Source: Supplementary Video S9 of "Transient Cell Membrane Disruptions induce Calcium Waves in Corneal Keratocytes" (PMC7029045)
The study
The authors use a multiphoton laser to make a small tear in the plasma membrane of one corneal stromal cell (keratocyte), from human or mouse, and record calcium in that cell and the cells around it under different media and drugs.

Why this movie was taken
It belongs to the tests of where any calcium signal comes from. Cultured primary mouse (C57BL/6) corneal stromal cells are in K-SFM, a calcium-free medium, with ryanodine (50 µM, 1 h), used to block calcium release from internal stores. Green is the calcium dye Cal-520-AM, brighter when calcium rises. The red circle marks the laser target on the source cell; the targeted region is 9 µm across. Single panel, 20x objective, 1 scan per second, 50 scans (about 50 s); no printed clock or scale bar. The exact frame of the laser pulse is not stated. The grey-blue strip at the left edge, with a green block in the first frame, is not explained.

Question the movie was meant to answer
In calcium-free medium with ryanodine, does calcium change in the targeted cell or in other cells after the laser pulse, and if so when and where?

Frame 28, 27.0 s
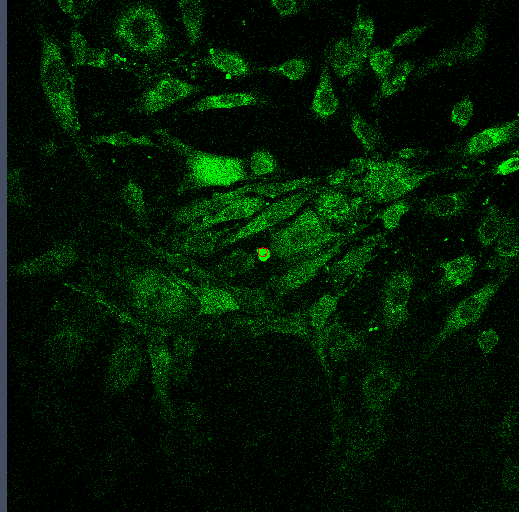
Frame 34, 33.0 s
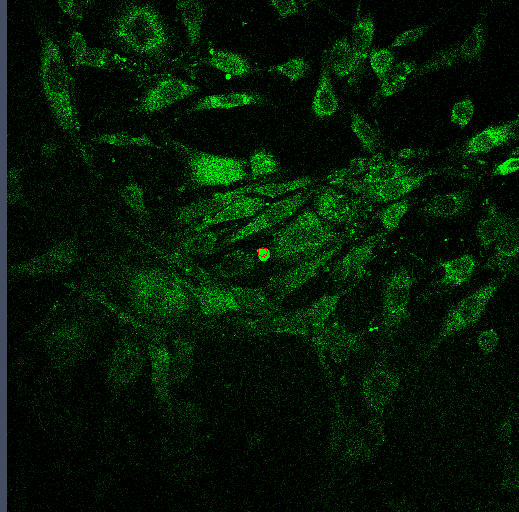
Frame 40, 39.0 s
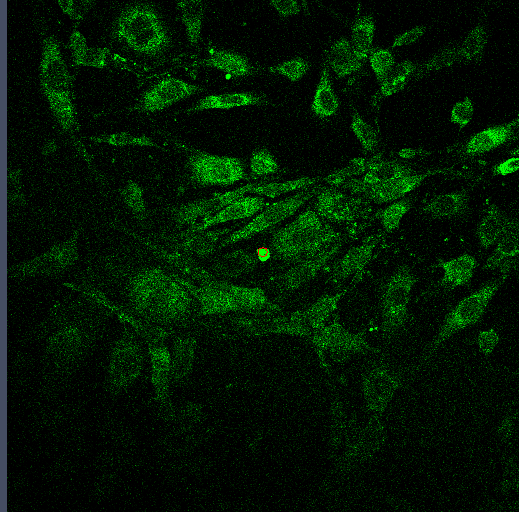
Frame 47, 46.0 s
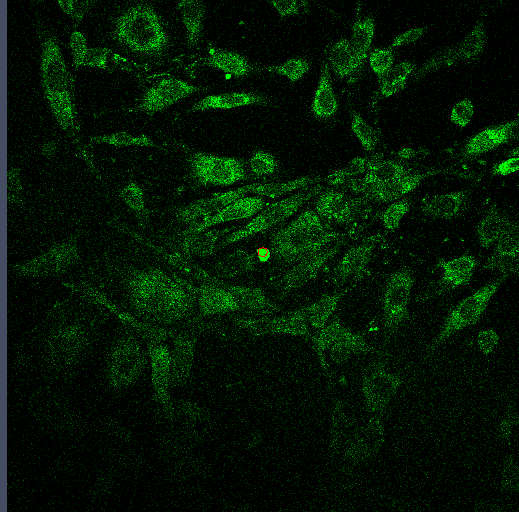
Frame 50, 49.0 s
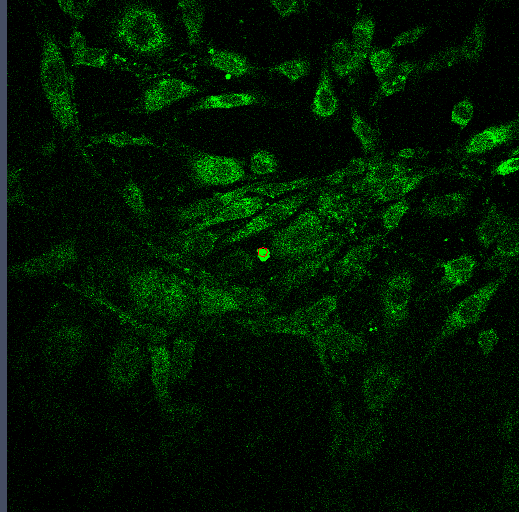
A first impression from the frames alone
A second volley of calcium transients clusters at about 34-38 s, roughly 22-25 s after each cell's first. Frames: the 45 µm cell fires at 9-11 s and again at 34-36 s. The triangular cell fires at 13 s and again from about 37 s. The slender cell rises at 12-13 s and slightly again at about 35 s. The compact cell hides its nucleus at 14-16 s and appears to do so again at 35-37 s; my notes missed this repeat. The intervals are similar although the cells lie on different sides of the wound. Established: IP3-driven oscillations need the ER to refill, mainly through SERCA, and external calcium usually supports later cycles. Inference: either these cells share an intrinsic period of about 22-25 s, which preserves the first-wave delays, or a second common signal such as a new ATP pulse crosses the culture. Both are notable with little external calcium and with ryanodine present. The slender and compact repeats are weaker than the 45 µm repeat.

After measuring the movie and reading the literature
A few cells near the wound fire twice
After a laser wound to one mouse corneal stromal cell in calcium-free medium with ryanodine, 4 of 14 measured sites around it showed a clear second calcium rise about 19-25 seconds after their first, but at different times rather than as one shared volley.

Do cells around a wounded stromal cell fire calcium once, or again? In this field a few fire again, but not as a volley.

Second transients are clear at 4 of 14 measured sites in the wave region: the cell just beyond the source, the triangular cell, the slender cell, and a south-east neighbour the first reader missed. The fourth cell the reader named, the compact one, is not secure. At the same threshold none of 93 bright sites far from the wound fires twice; with a stricter threshold only two cells remain, and with a looser one noise passes in the far cells too. Drift and lamp steps do not explain the four.

The claimed timing fails. Second half-rises run from frame 26 to frame 39, more spread out than the first ones, with intervals of 19 to 25 s. Difference images show the cells lighting at separate times.

The cause is undecided. I favour cells cycling on their own after the first wave: the events are confined to single cells, the source gives no second pulse, and some cells at similar distance stay quiet. But the statistical test the idea needs does not succeed. With four cells, second onset follows first onset (r 0.91, permutation p 0.125) no more convincingly than it follows distance (r 0.81, p 0.083), so a slow second signal remains open. Fifty seconds hold at most two cycles, there is almost no pre-wound baseline, and no drug here tests IP3 or SERCA.

Other movies offer thin support: one double-firing patch in mouse cells with calcium and one in human cells with ryanodine, the latter probably the wounded cell; none in mouse K-SFM alone, thapsigargin or apyrase, where few patches respond at all. A multi-cell second event appears in none of five, and no drug effect can be claimed.

The paper's text and Figures 1, 2, 3 and 8 count cells and integrate area, and do not mention repeats. The phenomenon is familiar: the same laboratory later described 0.03-0.05 Hz oscillations in a minority of corneal epithelial cells after the same wound, and wounded corneal endothelium oscillates even with external calcium chelated. What is left as new is the cell type and the calcium-free, ryanodine setting, and even that medium was nominally calcium-free with no chelator mentioned. Several minutes of recording with an unwounded baseline, plus apyrase or a phospholipase C blocker, would decide it.

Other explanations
1. Slow second signal or local relay (e.g. new ATP), about 25%. For: second onset rises with distance (r 0.81, p 0.083, n=4); late first responders (half-rise frames 21 and 25) could re-release ATP. Against: slender (54 µm) half-rises before the 38 µm cell, cells in between stay silent, no second source pulse. Distance also predicts first onset (r 0.88, n=5), so the two models are confounded.
2. Spontaneous activity independent of the wound, about 10%. For: almost no pre-wound frames, no unwounded movie. Against: 0/93 far sites double at 5x threshold.
3. Artefact, about 2% for the four cells, but likely for the compact shoulder and small frame-37 bumps: the 3x threshold that admits such events also passes 6-12 of 93 far sites.
4. Ryanodine promoting cycling (compatible with 1 or the main reading): S9 has four, ryanodine-free S7 none, but ryanodine-free S6 has one; one field each, so untestable here.

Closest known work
Nearest, opened (passages): PMC11023258, same laboratory, same laser wound and dye; several cells per field, not the majority, oscillate at about 0.03-0.05 Hz (20-33 s) in corneal epithelial cells, also in live mouse cornea. Same: wound, minority of cells, overlapping interval. Differs: epithelium; the passages found do not tie oscillation to Ca-free + ryanodine.
Opened (passages): PMC6409003, scraped bovine corneal endothelium; IP3-linked oscillations; Ca-free EGTA lowers peak number but not the share of oscillating cells; CPA leaves about 10% of responders oscillating.
Abstract only: PMC5769656 (MDCK membrane disruption), PMC5640625 (astrocyte waves).
Left as new: only the cell type (stromal keratocyte) and the setting (calcium-free medium with ryanodine). No keratocyte report found in the searches, which cover openly licensed titles and abstracts only.

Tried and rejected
Synchronous volley at 34-38 s: rejected. Uniform 22-25 s interval: rejected. Compact cell as a repeat: rejected (2.9x residual SD; missed by the pixel test and by the 3x test). Second rise in the cell above the triangular one: passes only at 3x, where far sites also pass. Drift, repeated frames, lamp steps: rejected for the four cells. Second pulse from the source: not seen. Constant interval versus distance front: both tested by permutation, neither significant and not separable. Loose pixel map produced noise doubles in S6 and S7 and was replaced by a noise-scaled test with minimum patch size. Sampling bias: late first responders cannot show a second event before the movie ends.

